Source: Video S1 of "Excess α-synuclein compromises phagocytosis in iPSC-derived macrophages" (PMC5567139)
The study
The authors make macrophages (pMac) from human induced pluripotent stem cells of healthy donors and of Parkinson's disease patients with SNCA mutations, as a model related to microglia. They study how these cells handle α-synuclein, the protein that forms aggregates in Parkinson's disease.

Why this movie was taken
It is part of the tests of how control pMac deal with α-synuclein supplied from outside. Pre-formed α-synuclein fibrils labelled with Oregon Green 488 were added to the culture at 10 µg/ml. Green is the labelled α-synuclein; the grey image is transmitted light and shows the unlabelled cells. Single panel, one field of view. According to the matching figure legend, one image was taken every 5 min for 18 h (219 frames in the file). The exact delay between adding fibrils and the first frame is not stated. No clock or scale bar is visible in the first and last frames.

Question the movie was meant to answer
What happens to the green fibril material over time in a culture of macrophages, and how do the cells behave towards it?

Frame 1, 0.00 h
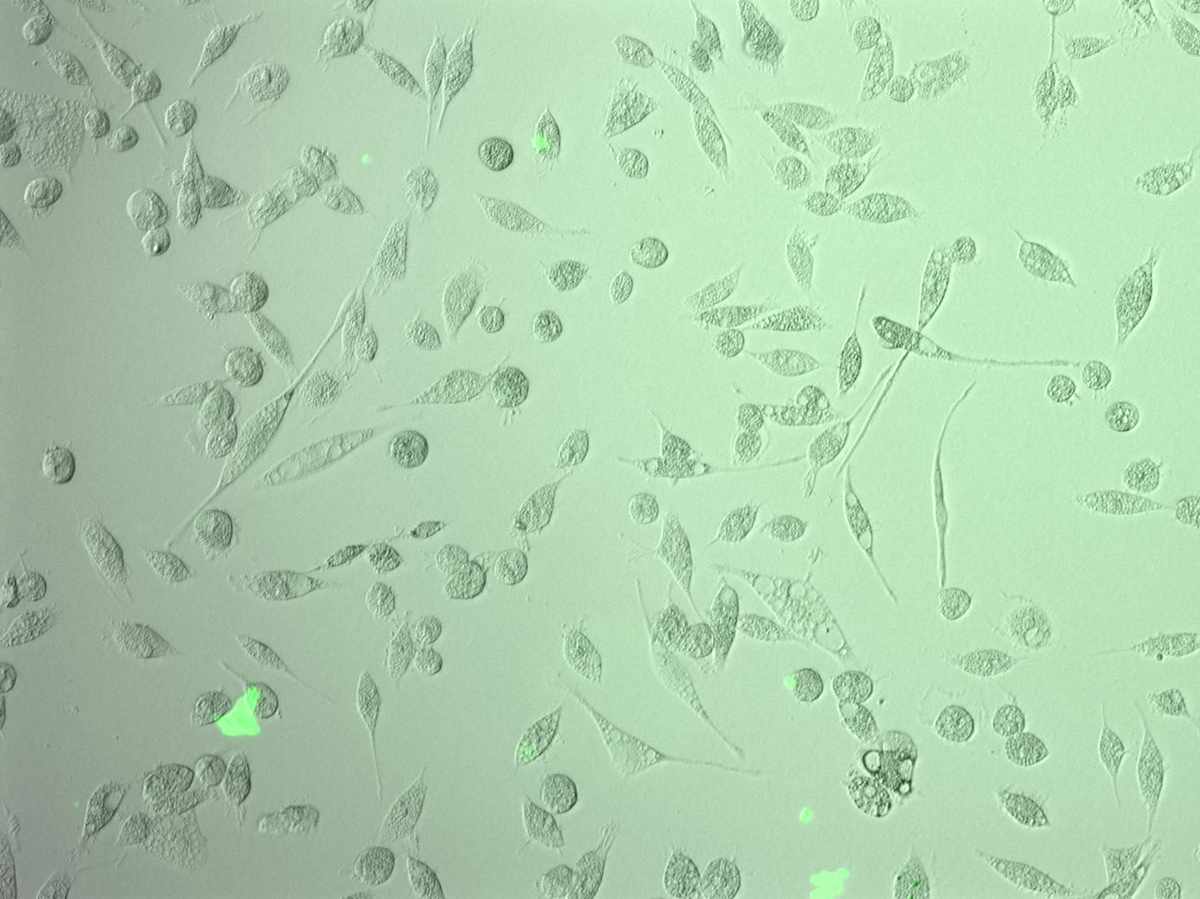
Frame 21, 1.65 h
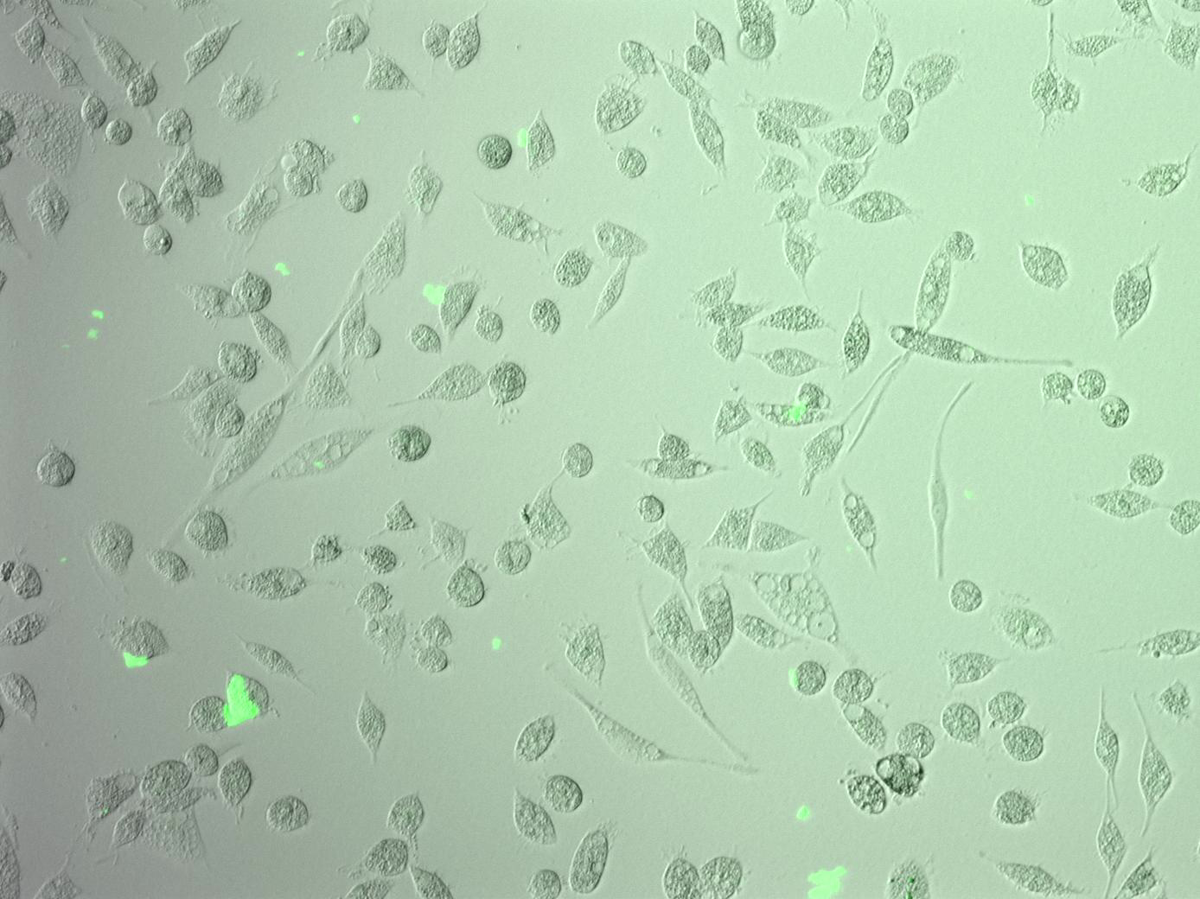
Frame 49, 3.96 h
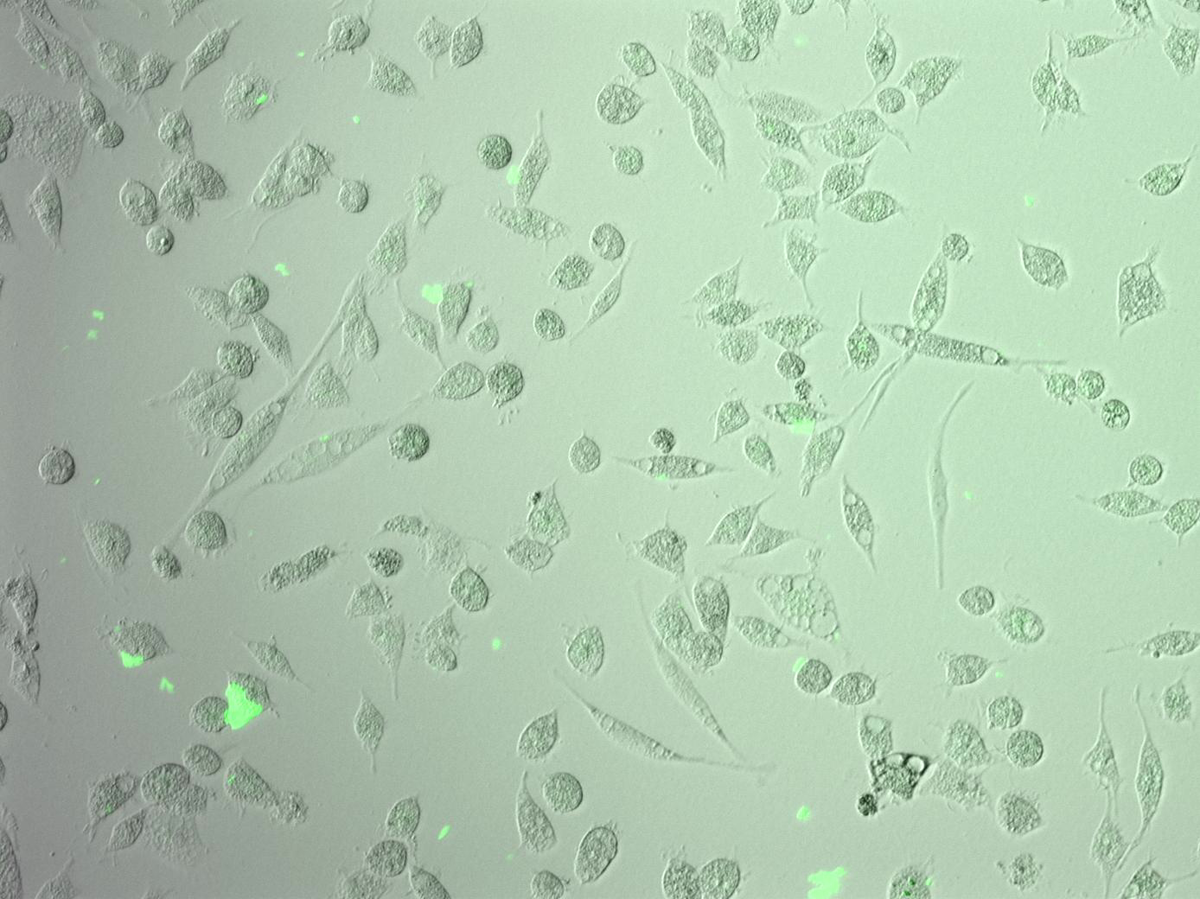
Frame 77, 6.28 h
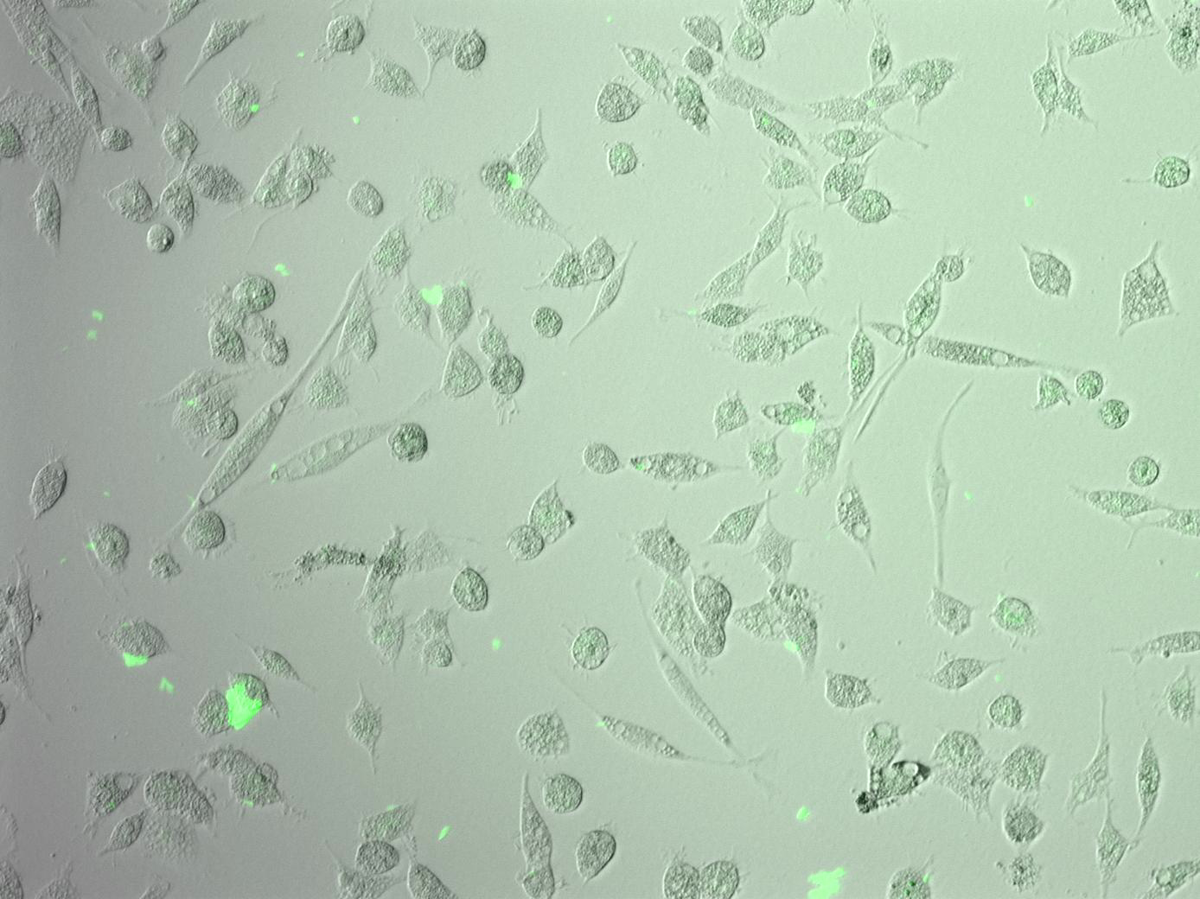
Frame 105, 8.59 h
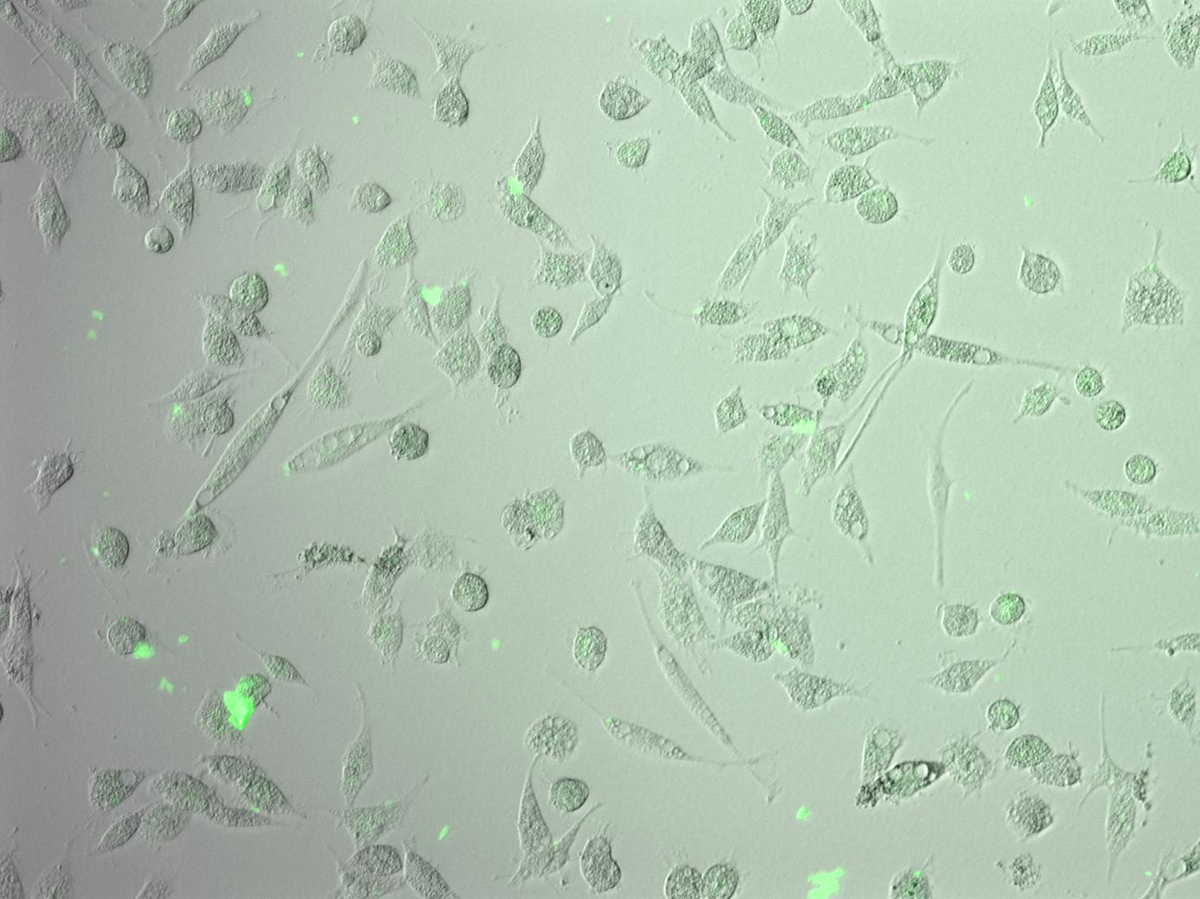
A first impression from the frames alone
A dark particle travels almost all the way round one macrophage and is not engulfed. Seen: a compact dark body sits at the lower-left margin of this cell at the start and at its upper-left by about 3 h. It is at the top at 4.62 h, on the right side from 5.61 to 6.61 h, at the lower right by 7.68 h, and at the bottom, by the junction with the neighbour, from about 8.2 h. It stays near there and is still at the lower-left margin after the doublet parts. The order of positions is consistently one-way. The attached neighbour shifts much less, from lower-left to left, so rigid rotation of the doublet does not easily explain it. Earlier notes described only the last move to the junction. Established: membrane-bound particles can be carried by cortical actin flow, and particles can be bound without being engulfed. Inference: the cell may carry bound debris around its edge by persistent circumferential cortical flow, or rotate beneath its neighbour, with the cell-cell junction acting as a trap. This would be an unusual way of handling bound cargo that is not taken up.

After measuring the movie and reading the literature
Dark debris travels once around a stationary macrophage
In one macrophage, a clump of dark debris at the edge crept clockwise almost all the way round the cell in about eight and a half hours while the cell itself did not turn, but two other edge-bound clumps only moved to and fro, and the debris may finally have been taken in.

What moves the debris could not be tested: the movie has no actin or membrane marker, no drug and no second recording. What follows is one cell.

Near the middle of the field a macrophage carries a dark, unlabelled clump at its edge. Followed frame by frame, it starts at the lower left, climbs the left side by 3 h, crosses the tip beside the tail at about 4.5 h, descends the right side from 5.5 to 7.5 h, passes the bottom at 8 h and stalls at the junction with a neighbour at about 8.5 h. It is one object, without gap or exchange. The first reader's order of positions is correct.

From the cell centre it turns clockwise by 337 degrees by frame 101, or 322 degrees about a fixed centre, with none of 34 fifteen-minute steps backward by more than 3 degrees. It travels about 107 um at about 0.2 um per minute by my estimate from the Figure 4A bar. Progress is uneven, and after the stall it drifts back slightly. Chance reversal is excluded at 15-minute and 1-hour blocks, but not at 2-hour blocks (P = 0.12).

The cell does not turn with it. With the clump masked, three bands from the centre to the rim turned 12-14 degrees while the clump turned 162, and an imposed 6-degree turn was recovered. The tail keeps its direction. The neighbour does not touch the clump during the upper and right-hand parts. Movement along the margin is thus the simplest reading. Pale protrusions beside the clump suggest local protrusion and retraction; a steady circumferential flow is not shown.

Two results speak against a general habit of these cells. A green clump on another cell shuttled for about 11 h, with 11 forward and 9 backward steps and a net 42 of 182 degrees, before moving inside the outline. A second moved to and fro, net 81 of 569 degrees, roughly measured. So the circuit is 1 of 3 followed clumps.

'Not engulfed' is not supported after the doublet parts at about 12.3 h: the granules then lie inside the outline, on top or within.

The paper shows only one fibril uptake elsewhere in the field (Fig 4A); Fig 5 and the supplement add nothing on this. The nearest paper opened is bead carriage by Dictyostelium; actin-driven bead transport and debris gathering by astrocytes are related. I found no report of a circuit. I rate it a clear single observation of a known kind of transport, mechanism untested.

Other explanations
1. Rigid rotation of cell or doublet: about 2%. Three bands, clump masked, turned 12-14 deg against 162 deg, with a positive control. A thin moving membrane sheet without texture is not excluded.
2. Different particles in turn or tracking error: about 2%. Continuous at 5-min sampling, stable dark area.
3. Clump inside a peripheral phagosome or lamella: about 12%. For: within the outline at frames 1-5, about 55-63 and after 149. Against: projects beyond it at frames 7-50 and 65-92.
4. Clump is a living or dying fragment that crawls by itself: about 9%. It changes shape; not testable without a marker.
5. Neighbour drags it: about 3% for the whole journey, since it does not touch the clump at upper left, top or right. Contact may explain the final move and stall.
6. Other: about 7%.
Within the best reading, persistent rim flow and a chance walk with about 2 h of persistence cannot be separated.
Later fate: taken up from about 12.5 h, or still bound; about even, undecided.

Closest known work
Nearest, opened: PMC6364505. Dictyostelium cells pick up beads that stay on the surface and are carried for hours (mean attachment 224 min). Same: long-carried bound cargo. Differs: the whole cell travels with the bead; passages read report no circuit of a stationary cell.
PMC5299216 (opened): bead on a fibroblast lamellipodium carried by actin polymerization towards the nucleus. Differs: inward, not along the margin.
PMC3312890 (opened): astrocytes gather, bind and engulf debris in time-lapse. Differs: no circuit in the passages read.
Abstract only, not opened: PMC2518865, PMC7262594, PMC9589029 and PMC6687134, PMC13117700.
Left as new: one near-full, one-way trip of bound debris round a macrophage that does not rotate. Ten searches on titles and abstracts cannot show that it is unreported.

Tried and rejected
- Watershed centroid for the whole movie: stuck; replaced.
- Tracker after about frame 178: jumped to the neighbour.
- Field-wide search for dark bodies: mostly linked cell shadows; gives no count of similar events.
- Clump A, host near x 911, y 890: first tracking failed from a wrong seed. Re-seeded, 39 fifteen-minute steps: net 42 deg, summed 182 deg, range 49 deg, 11 forward and 9 backward. It shuttles for about 11 h, then moves inside the outline by about frames 164-175. Host cut by the frame edge; centre fixed by hand.
- Clump B, host near x 545, y 150: net 81 deg, summed 569 deg, ratio 0.14; centre switched cells after about frame 75, so only roughly usable.
- Large aggregate near x 240, y 730: changes side relative to its host, but touches another cell and the host crawls; not counted.
- Whole-cell rotation, particle exchange, duplicated frames: tested and rejected.

